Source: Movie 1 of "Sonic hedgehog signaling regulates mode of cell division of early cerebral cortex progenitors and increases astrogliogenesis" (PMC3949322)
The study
The authors culture cells from the dorsal telencephalon of embryonic day 13 mice, a mix of neural progenitors and post-mitotic neurons, treat them with SHH, the pathway inhibitor cyclopamine or ethanol, and follow division, differentiation and survival by time-lapse microscopy.

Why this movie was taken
It is the control (ethanol, the vehicle), to be compared with matching cyclopamine and SHH movies. Cells come from Tau-GFP mice; GFP (green, left panel, labelled 1) reports neuronal differentiation. A retrovirus carrying red fluorescent protein (RFP; red, right panel, labelled 2) marks progenitors that were dividing when infected, and their progeny. The printed clock, apparently day - h:min:s, runs from 0 - 18:21:39 to 3 - 10:47:37, about 64 h in 22 frames (about 3 h apart if evenly spaced). Cultures were imaged every 4 or 5 min (the paper gives both). No scale is given.

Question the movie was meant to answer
Under control conditions, how do the numbers of RFP-labelled and Tau-GFP cells change over time, if at all?

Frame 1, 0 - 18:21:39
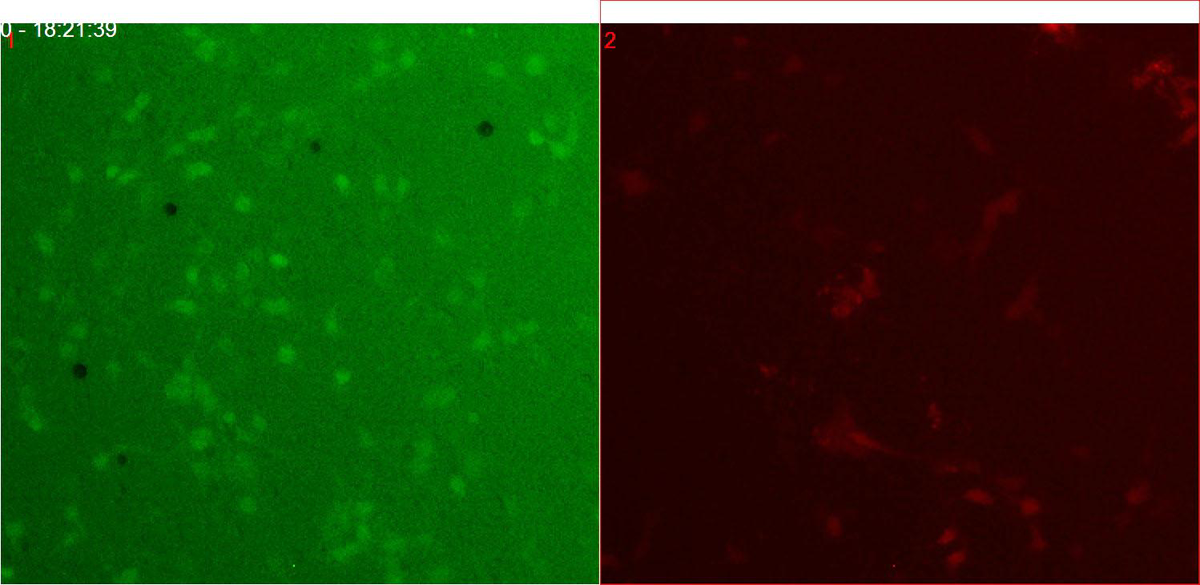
This culture mixes two linked populations from the embryonic day 13 dorsal telencephalon: progenitors that either divide to renew themselves or produce neurons, and neurons that have already left the cell cycle. Tau is a microtubule-associated protein that newborn neurons switch on, so Tau-GFP reports cells that have committed to differentiation. Retroviruses of the type usually used need mitosis to integrate, so RFP tags cells that were dividing at infection and is inherited by their daughters; a cell that later carries both markers would be a neuron born in culture. SHH, from other work, relieves Patched's block on Smoothened and so activates Gli transcription, while cyclopamine blocks Smoothened. Ethanol alone should leave any endogenous signaling intact, giving the baseline balance of division, differentiation and death.

At about 18 h, neurons are already plentiful: dozens of small, rounded Tau-GFP somata are scattered through the field, most of them weak, and high background could hide their neurites. The RFP lineage is sparser and faint, probably because viral expression is still building. Some labelled cells are elongated, and one broad cell extends a long process, as progenitors can, though shape alone does not prove identity. Granular RFP clumps may be clustered or dying cells.

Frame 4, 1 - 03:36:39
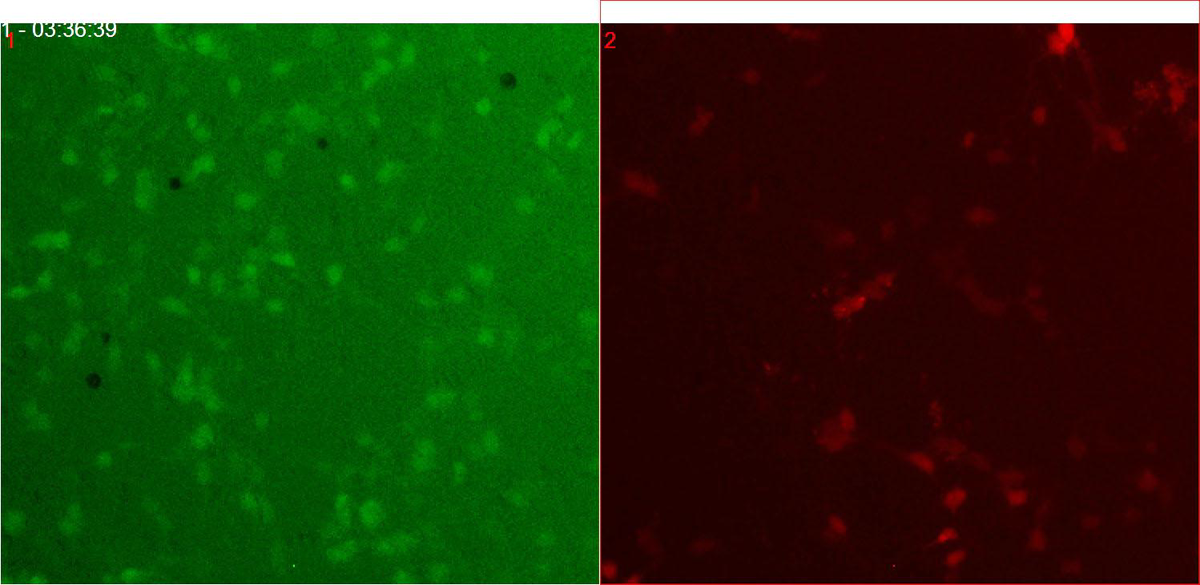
The RFP lineage becomes easier to see over these nine hours. Cells already faintly labelled, such as the group low in the field, brighten in place, and a cell at the upper edge lights up strongly, along with trailing processes that were barely visible earlier. The RFP cells stand out about one and a half times as strongly while their number rises only slightly, which supports the earlier guess that viral RFP is still accumulating. The extra visible cells cannot be read simply as proliferation. Some may be new daughters, but no division can be followed at three-hour sampling.

The labelled cells are also remodelling. Within three hours a bright, compact cell appears along the course of the broad cell's long process, which thins to a faint thread running to it. Part of that process may therefore be the trailing process of this second cell, perhaps one migrating away. The broad cell itself becomes more compact, probably by actomyosin contraction, with a small bright body on its edge that could be an overlapping neighbour. It does not clearly split, so division is not shown.

Tau-GFP neurons hold steady for six hours, and somewhat more somata stand out by the last sample. Roughly half of that rise can be put down to cells becoming brighter against a falling background, so any gain in neurons is still small.

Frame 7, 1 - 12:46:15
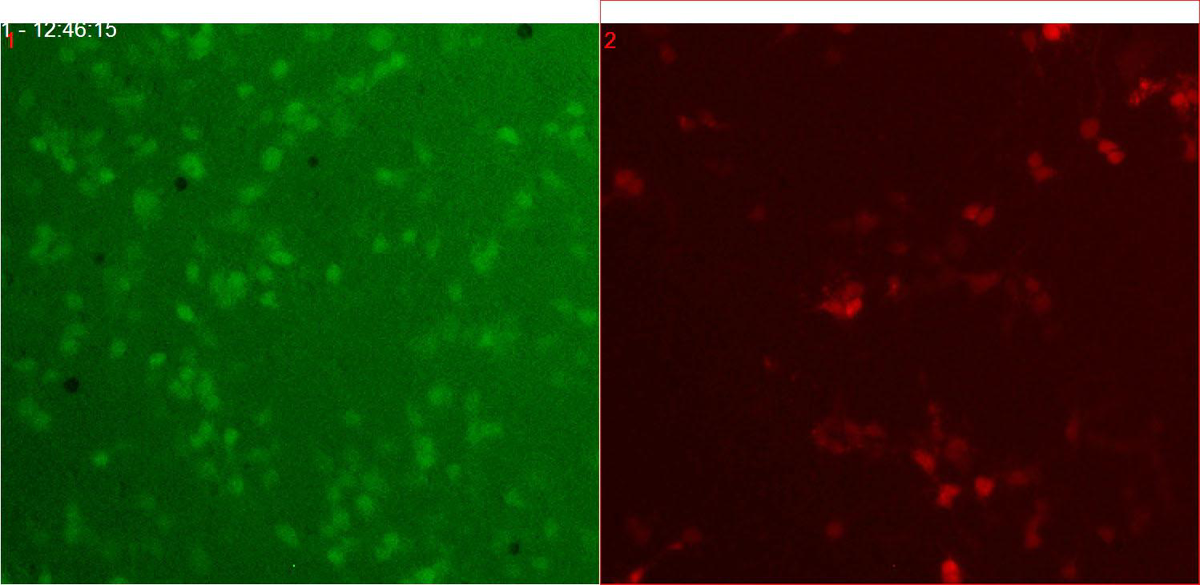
Progenitors in the RFP lineage are now probably dividing, so the rise in labelled cells is no longer explained by reporter build-up alone. The best candidate is a single labelled cell in the upper right half that stays put, becomes compact and brighter over about six hours, then is replaced by two smaller, equally bright cells pressed together. Close by, spindle-shaped cells with a long process give way to a rounded cell and a tight doublet. Mitosis takes roughly an hour or less in these progenitors, so three-hour sampling catches daughters but misses the split. A third pair nearby is weaker evidence, since two separate cells were already there three hours earlier and may simply have met.

Daughter fate is unresolved: no doublet shows clear Tau-GFP gain. The Tau-GFP neurons shift and regroup without a convincing net change in number. Granular RFP clumps persist, perhaps marking dying cells, so some loss may offset these births.

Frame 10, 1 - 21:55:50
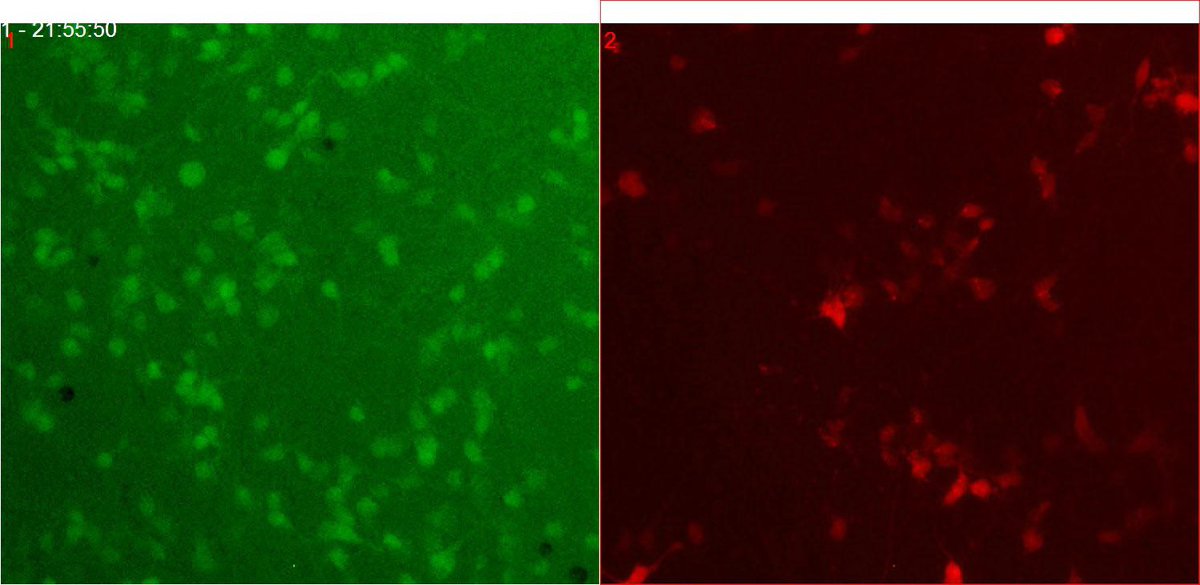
Daughters of the probable divisions are now behaving as independent, motile cells, which strengthens the division reading. The best-candidate pair stays as two cells and slowly draws apart, one briefly putting out a short process. The tight doublet nearer the upper right changes faster: within about three hours its place is taken by spindle-shaped cells with fine processes, which then spread apart, probably as daughters re-adhere, rebuild their microtubules and migrate. One fine process lengthens until it spans the whole distance between the upper-right cluster and a broad cell beside the central group, then is gone three hours later. Since a shorter process already pointed that way from the spindle cells, it may belong to a cell near the cluster rather than to the broad cell. More RFP-labelled cells become visible between the established groups, from division, migration or rising reporter.

The bright central clump resolves into an elongated cell with processes beside a dimmer, rounder one, so my suggestion that granular clumps mark dying cells looks wrong there.

Tau-GFP somata increase by roughly 20 to 30 percent and a few show thin neurites, consistent with new and maturing neurons. One elongated RFP cell beside the lower group closely matches a Tau-GFP body as both change shape, the first candidate for a neuron born in culture, although stacked cells could look similar. The best-candidate daughters remain without Tau-GFP.

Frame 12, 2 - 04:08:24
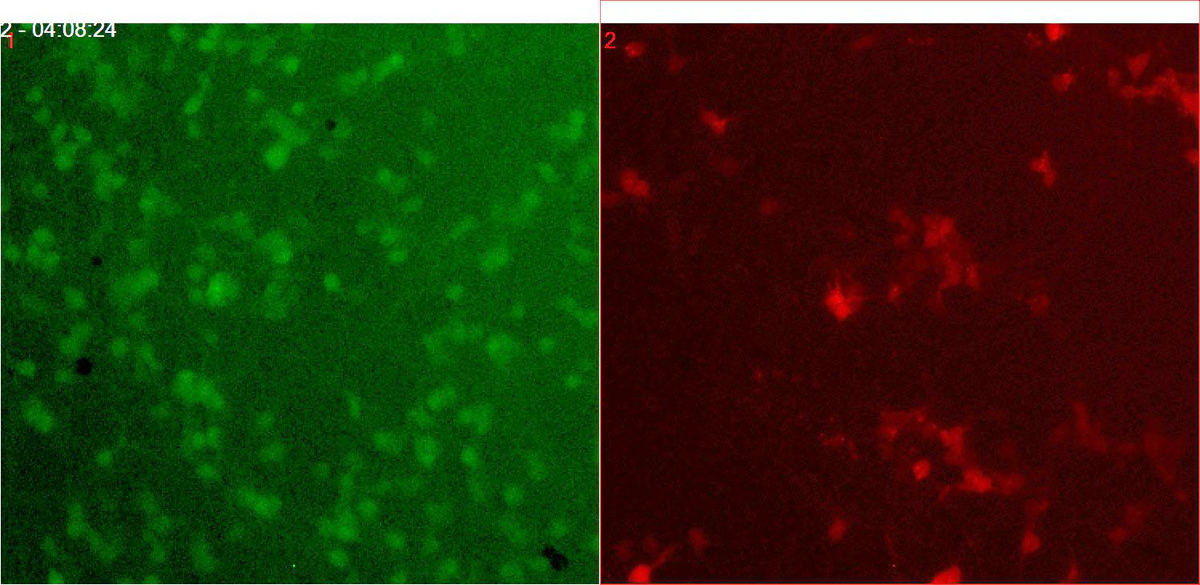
RFP-labelled progenitors and their progeny are now reorganizing more than multiplying. Over six hours the separate cells of the central group join into a branching chain. In the lower group, two bright neighbours come together within three hours and stay joined, while one rounded cell stays apart. Cell-cell adhesion, perhaps through cadherins, could hold such groups together as cells crawl, but overlap of flattened cells would look similar. Softer borders in the crowded groups mean that a merged outline is not evidence of lost cells, and I see no convincing new division.

The bright central cell extends several short, pointed processes. Farther right, a bright lobed cell becomes faint and stretched, then compact but still dim; flattening, injury or a focus change could explain this.

One large, round Tau-GFP cell in the upper left is gone within three hours. In the same sample an elongated Tau-GFP cell with a long process appears a few cell widths away and then moves on toward the upper edge. The round cell may therefore have spread and migrated, though detachment or death of one cell and arrival of another would look the same. The other Tau-GFP neurons mostly persist, with at most a small net gain. A brighter Tau-GFP soma lies beside the central RFP cell, but it sits outside that cell's outline, so the central cell is not double-labelled. The elongated candidate beside the lower group still carries both markers.

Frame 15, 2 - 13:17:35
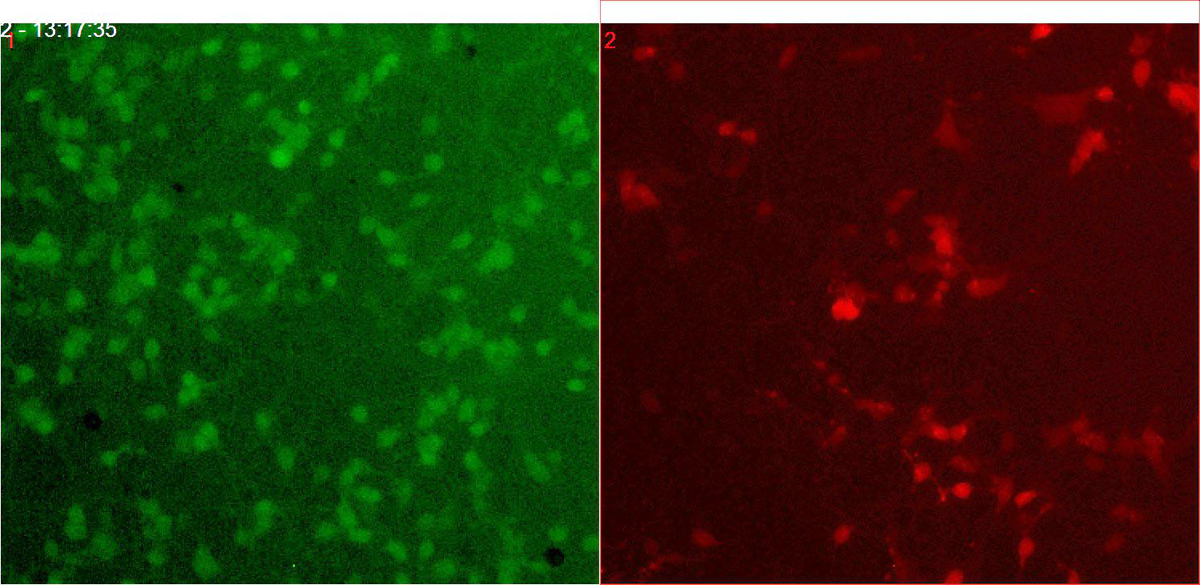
RFP-labelled cells are now separating again, with probably some further division. The chain-like lower group breaks up over nine hours into many small, compact cells, some joined by thin, beaded processes. Its earlier merged outline was therefore largely transient contact or overlap, so the higher apparent count is not all births. The best division candidate is in the upper left, where one cell with short processes is replaced by a tight doublet, then by two cells drawing apart. Neither of those presumed daughters shows Tau-GFP.

Motility is fast near the upper right: a cell stretches into a bipolar shape with a long leading process, then several labelled cells gather there and partly regroup within hours. Broad, faint, flattened cells also appear nearby, perhaps migrating or spreading progenitors. The bright central cell withdraws its processes and stays rounded, becoming lobed by the end of the interval, so division or early death is possible.

Tau-GFP neurons become more numerous, by roughly a quarter over these nine hours and in every part of the field. The rise remains when the overall brightening of somata is allowed for, so differentiation is probably adding neurons faster than they are lost. Some of the gain could still be faint cells passing the visible limit.

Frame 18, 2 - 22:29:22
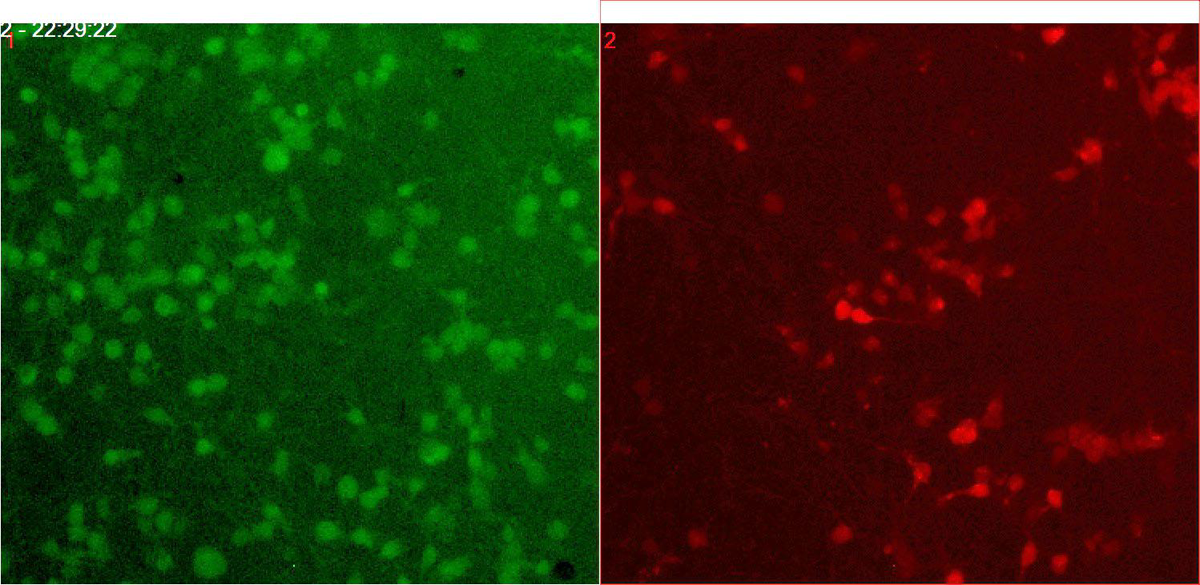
The bright central RFP cell has probably divided, so the early-death alternative I raised now looks less likely. The lobed body resolves within about three hours into two touching, similarly bright cells, and both are still there six hours later. A long, thin process extends from one of them for at least six hours, outlasting the brief extensions seen earlier. By the end of the interval a trace of Tau-GFP appears in the pair, clearer in the cell with the process, where the mother had none. That fits a young neurite and the start of neuronal differentiation, but the signal is still weak. The presumed daughters in the upper left remain Tau-GFP-negative, so the two divisions may be leading to different fates.

Nearby, the RFP group spreads into more small, separate cells, while its brighter members rearrange every three hours, so division and migration both probably contribute. Several of the dimmer RFP cells now match Tau-GFP bodies in position and shape, as expected if neurons are being born from the infected lineage. Toward the upper right, one broad, faint cell becomes a compact oval and joins its neighbours, suggesting that flattening is reversible. Another elongates toward the upper edge and is lost from view, probably by migration.

Tau-GFP somata look rounder and more distinct, but their number has levelled off.

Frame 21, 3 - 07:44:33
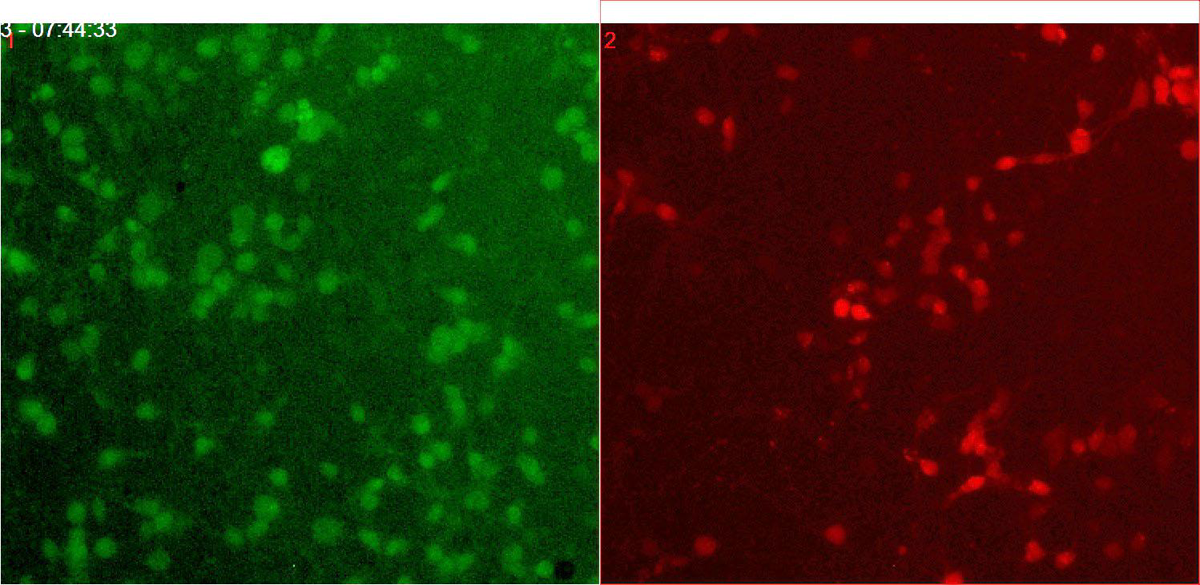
Neuronal differentiation is now visible inside the RFP lineage. Both cells of the bright central pair gain Tau-GFP steadily over these nine hours, and by the end two Tau-GFP bodies fit the outlines of the two RFP cells. RFP in the pair hardly changes, and some similarly bright RFP cells have little Tau-GFP, so leakage between markers is an unlikely cause. If the pair are sisters, as seems probable, their mother made a neurogenic division giving two neurons. Their long process disappears within three hours, so it was probably a transient neurite.

The lineage is also dispersing. A cell from the upper edge of the central group advances toward the upper right over about six hours, becomes bipolar and extends a long process, until it links through another bright cell to the upper-right cluster. Such a process probably steers by adhering ahead while actomyosin pulls the soma forward. In the lower group, compact neighbours stretch and join into a branching cluster, while the adjacent faint band resolves into separate cells. The total number of RFP cells barely changes, so rearrangement dominates.

Tau-GFP neurons decline by roughly a tenth, almost entirely on the left, where about a quarter of the somata are lost, including a pair below the central cluster. Death, detachment, migration or fading could each explain this. Near the top, small bright bodies beside a persistent round cell may be apoptotic fragments. Neurons still outnumber those at the start of the movie.

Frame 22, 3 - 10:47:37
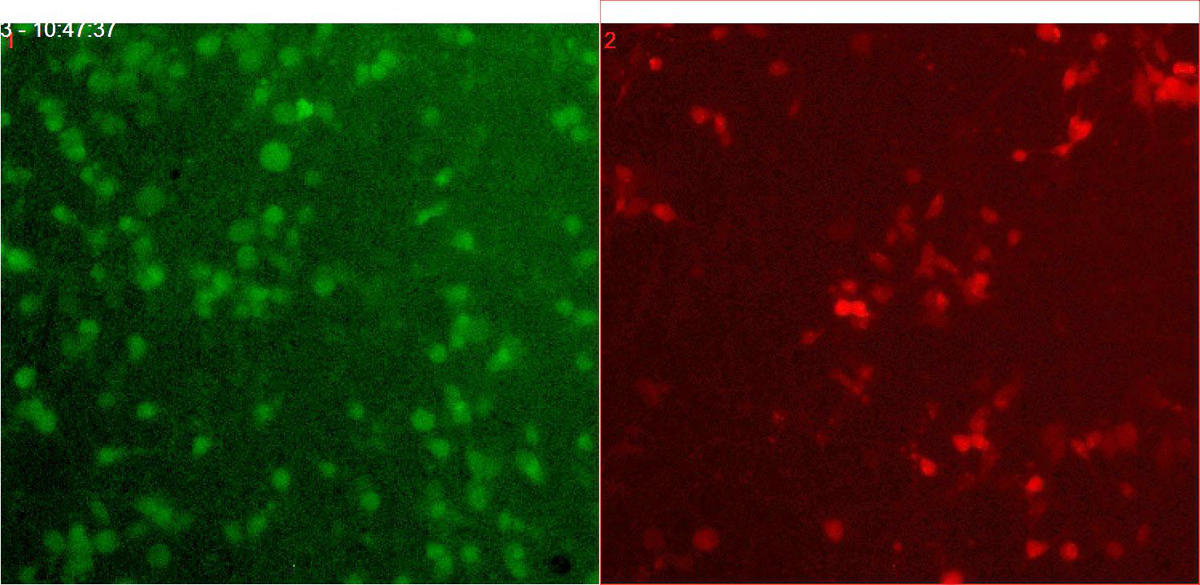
The RFP lineage ends the movie still migrating, with no convincing new division in these three hours, and part of it turning into neurons. Both cells of the bright central pair survive, pressed together, and their Tau-GFP reaches its highest level. About a dozen RFP cells in all now match a Tau-GFP body in position and shape, among them several small, dimmer cells just above the pair, so neurons have probably been born from cells infected as progenitors. Stacking could explain individual cases. The upper-left pair shows little or no Tau-GFP of its own and may still be progenitors.

The bipolar migrating chain shortens toward the upper right. Its spindle-shaped swelling becomes a compact body against the bright cell ahead, and a small rounded cell follows on a thread-like process. The link onward to the upper-right cluster disappears, so it was a transient contact. Actomyosin contraction probably draws the bodies forward while adhesions turn over. In the central group, one compact stack becomes angular, spreading cells and two neighbours join, while the lower group loses its long extensions.

Most Tau-GFP neurons persist, but their number falls by about another tenth, now in the middle and right of the field. The small bright bodies near the top are reduced to one compact spot, compatible with apoptotic clearance but not proof of it.

Overall, RFP-labelled cells end more numerous, through probable divisions plus reporter build-up and migration. Tau-GFP neurons rise to a peak in the third day, then partly decline, ending above their starting number.

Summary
Embryonic day 13 cortical progenitors divide to renew themselves or yield neurons. Retroviral RFP tags dividing cells and their progeny; Tau-GFP marks cells committed to neuronal differentiation. At 0 - 18:21:39 the RFP lineage is faint, while Tau-GFP neurons are already plentiful. Up to about 1 - 03:36 the lineage mainly brightens as reporter accumulates. By 1 - 12:46 tight doublets replace single cells, suggesting divisions, and by 1 - 21:55 their presumed daughters separate and put out processes. RFP cells gather into chains near 2 - 04:08, then break up into many small cells by 2 - 13:17, while Tau-GFP neurons increase across the field. A bright central cell probably divides by 2 - 16:20; both daughters then gain Tau-GFP up to the end, alongside other RFP cells that now carry both markers. Migration and changing contacts, probably driven by adhesion turnover and actomyosin contraction, dominate the last twelve hours. Tau-GFP neurons decline after 2 - 22:29, first on the left. Death is one possible cause, never directly established.

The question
The movie largely answers this, with uncertain sizes. Visible RFP-labelled cells increase from about 40 at 0 - 18:21:39 to about 105 by 2 - 22:29:22, then stay level to 3 - 10:47:37. Allowing for reporter build-up reduces the gain to perhaps a third, so division (doublets at 1 - 12:46:15, upper left by 2 - 10:14, central pair by 2 - 16:20) is only part of it, beside migration. Tau-GFP neurons rise from about 70 to a peak near 180 around 2 - 13:17 to 2 - 22:29, then fall to about 140. Allowing for brighter somata, the peak is nearer 130 and the end about 95, so rise and later partial loss both remain. About a dozen RFP cells finally match a Tau-GFP body, so neurogenesis from the RFP lineage probably occurs. Tracking at the original interval would give rates and test death; SHH dependence needs the matching movies.

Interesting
First, both presumed daughters of the bright central cell stay together for about eighteen hours and switch on Tau-GFP in parallel, one extending a long process from 2 - 16:20 to 2 - 22:29. This looks like a symmetric neurogenic division. The presumed daughters in the upper left show little or no Tau-GFP about twenty-four hours after separating, so they may have renewed as progenitors. I am fairly sure of the behaviour, less sure of the lineage. Track both pairs at full time resolution, then stain for Sox2, Tbr2 and βIII-tubulin.

Second, RFP cells repeatedly join and disperse, and a migrating chain links only briefly to the upper-right cluster. Transient adhesion might guide migration or let cells signal to each other, though overlap could mimic contact. Confidence is moderate. Membrane labels and N-cadherin blockade would test it.

Third, one Tau-GFP cell near the top stays in place while becoming rounder and nearly doubling its visible area between 1 - 12:46 and 3 - 10:47. It could be swelling under stress, detaching, or be two merged cells. The enlargement is likely real, its cause uncertain. Propidium iodide, a caspase-3 reporter and z-stacks would separate these.

